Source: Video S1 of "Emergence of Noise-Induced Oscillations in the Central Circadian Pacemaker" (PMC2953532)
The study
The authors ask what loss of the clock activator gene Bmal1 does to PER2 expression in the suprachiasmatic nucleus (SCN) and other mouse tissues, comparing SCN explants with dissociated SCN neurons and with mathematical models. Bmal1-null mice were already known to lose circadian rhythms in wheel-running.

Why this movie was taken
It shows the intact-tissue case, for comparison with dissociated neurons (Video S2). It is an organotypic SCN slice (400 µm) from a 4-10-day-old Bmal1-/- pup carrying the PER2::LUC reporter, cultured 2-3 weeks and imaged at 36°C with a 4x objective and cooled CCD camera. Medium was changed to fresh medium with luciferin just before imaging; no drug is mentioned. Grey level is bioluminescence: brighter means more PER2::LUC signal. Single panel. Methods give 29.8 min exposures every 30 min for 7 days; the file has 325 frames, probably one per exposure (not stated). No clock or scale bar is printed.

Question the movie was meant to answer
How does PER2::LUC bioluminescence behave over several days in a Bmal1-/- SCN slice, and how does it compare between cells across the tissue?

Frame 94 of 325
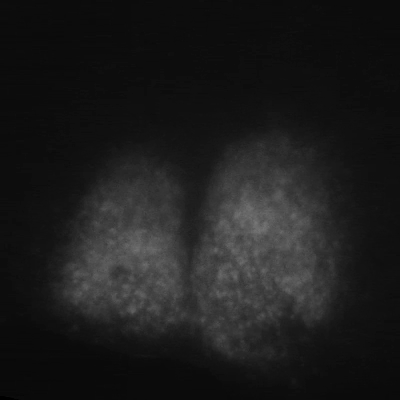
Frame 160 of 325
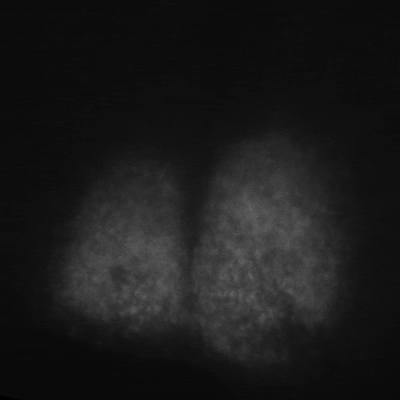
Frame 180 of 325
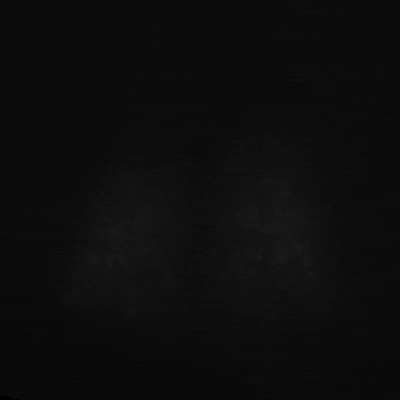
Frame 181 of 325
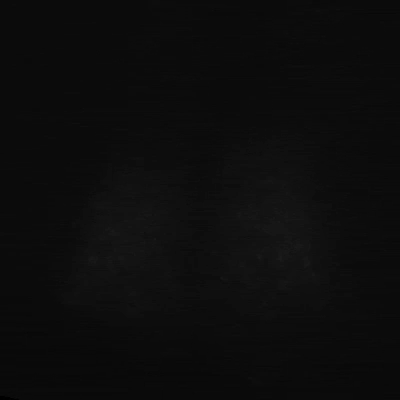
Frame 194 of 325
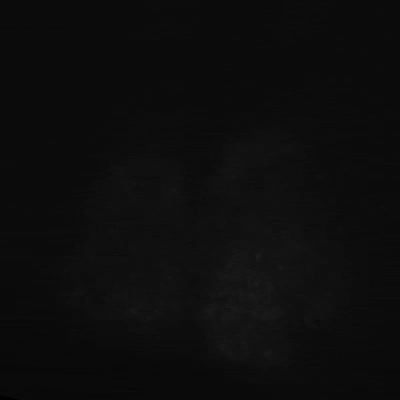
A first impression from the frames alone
One bright ventral spot lies at the centre of the starting patch in several waves: a candidate hub. Seen: a cell-sized bright spot or cluster occupies nearly the same place early in waves at frames 232, 268-269 and 303-306, probably also at 84, and is still prominent near peaks (204, 213, 278, 315). The patch that brightens first surrounds it. Inference: wave timing is irregular but the starting place is not, so a fixed group of strongly driven or highly connected neurons may ignite the network. The notes describe bright ventral cells and a right-sided start separately but do not link them. A cell with high gain would also seem early simply by crossing visibility first.

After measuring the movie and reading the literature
Bright spot is not the wave's starter
In one brain-clock slice lacking the gene Bmal1, an unusually bright spot seems to light up first in each wave, but once brightness is corrected for it rises about when its neighbours do, inside a broad ventral area that rises before the tissue dorsal and lateral to it.

No test of cause was possible: nothing was ablated or silenced, the cells are unidentified, and there is one slice with no wild-type counterpart. What follows is about timing only.

The slice lacks Bmal1, and its PER2::LUC signal rises in irregular waves. The first reader saw one bright spot at the heart of the area that lights up first and proposed a hub.

The spot exists. It is the strongest local peak in 6 of 8 early-wave frames and 4 of 4 later ones. With a single brightness threshold it ranks first to third of 90 right-side spots in 8 of 8 waves. Scaled to its own trough and peak it is first in 0 of 8, ranking 5th to 41st, and follows its surrounding ring in 6 of 8, by two minutes on average. It also lies 23-37 pixels from the start centroid in five of six waves with a compact start, and 72 in the sixth. Its rise is 1.1-1.5 times its surroundings' throughout each wave, which is what a brighter cell gives. A one-hour lead would have been seen; half an hour is marginal.

Some measurements go the other way. A different right spot precedes its local surroundings in 8 of 8 waves by about eight minutes, but it was chosen afterwards from 104. The brightest left spot precedes its ring in 7 of 8, falling to 5 of 8 and within noise after local correction. So this spot is rejected as a leader; small leaders in general are not.

The patch is real. The ventral territory precedes dorsal and lateral tissue of its own nucleus in 8 of 8 waves on both sides, whatever the exact region placement. The right ventral tip is earlier still in 1 of 8. Once, at frames 103-112, right core rose alone while dorsal tissue fell. A refractory shell could explain this, but the trend across seven intervals is weak.

The source paper calls the cells tightly synchronised and models all-to-all coupling. Figures 1, 2, 6, 7, S5 and S6 show no phase map, though Figure 2B's heatmap looks staggered at the shoulder. The nearest opened paper, Patton 2020, already reports ventral core before most shell in slices with Bmal1; another, on early postnatal slices, reports dorsal starts and argues against a fixed pacemaker. What is left is that order in one Bmal1-null slice and one isolated core firing. The hub finding as handed in is a brightness artefact.

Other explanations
The named spot is an igniting hub (about 4%). For: fixed place inside the early territory. Against: first in 0 of 8 after normalisation; one wave starts 72 px away.
Some other small group leads (about 10%). For: right spot (232, 243), left spot (311, 133). Against: post hoc choice, leads of minutes, sampling 30 min, thick slice.
Patch order is also only brightness (about 3%). Against: 8 of 8 in each nucleus after scaling, robust to ROI shifts, and present at 50%.
Drift, focus or compression (about 3%): small corrected drift, spot stationary.
Patch as driver versus merely earlier phase: cannot be separated without perturbation.

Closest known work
Nearest opened: PMC7341843 (Patton 2020, opened in passages). Slices with Bmal1: PER2::LUC activity runs from a small dorsomedial lip into the ventral core, then the shell; VIP cells are early; VIP/VPAC2 axis called a pacemaking hub. Same: core before most shell. Left as new: that order in a Bmal1-null slice, and the once-seen isolated core firing.
PMC2953532 (source, opened): same movie, no spatial analysis found.
PMC4759822 (opened in passages): early postnatal slices, dorsal-to-ventral waves, argues against a fixed pacemaker.
PMC9203024 (opened in passages): cites work placing functional hubs in the core; its own model networks lack hubs.
PMC12218236 (opened in passages): dorsal lip leads, ventrolateral region lags.
PMC4159586 (opened in passages): wild-type, Cry-null and Vipr2-null slices; no Bmal1-null map in the passages returned.
PMC3372489 opened in passages, not about this. PMC4843423 and PMC3423955 could not be opened.

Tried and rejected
Spot first in the right nucleus: 0 of 8. Spot first among 25 patch spots: rank 3-16 at 10%, 4-19 at 20%. Brighter cells rise earlier: the opposite, weakly (rho 0.26-0.28). One fixed start place: fails in 1 of 6 waves with a compact start. Excess-only timing: too noisy. Left brightest spot as a matching hub: disappears into noise after local-surface correction. Right spot (232, 243): survives in 8 of 8 but post hoc. Refractory trend: rests largely on one wave.

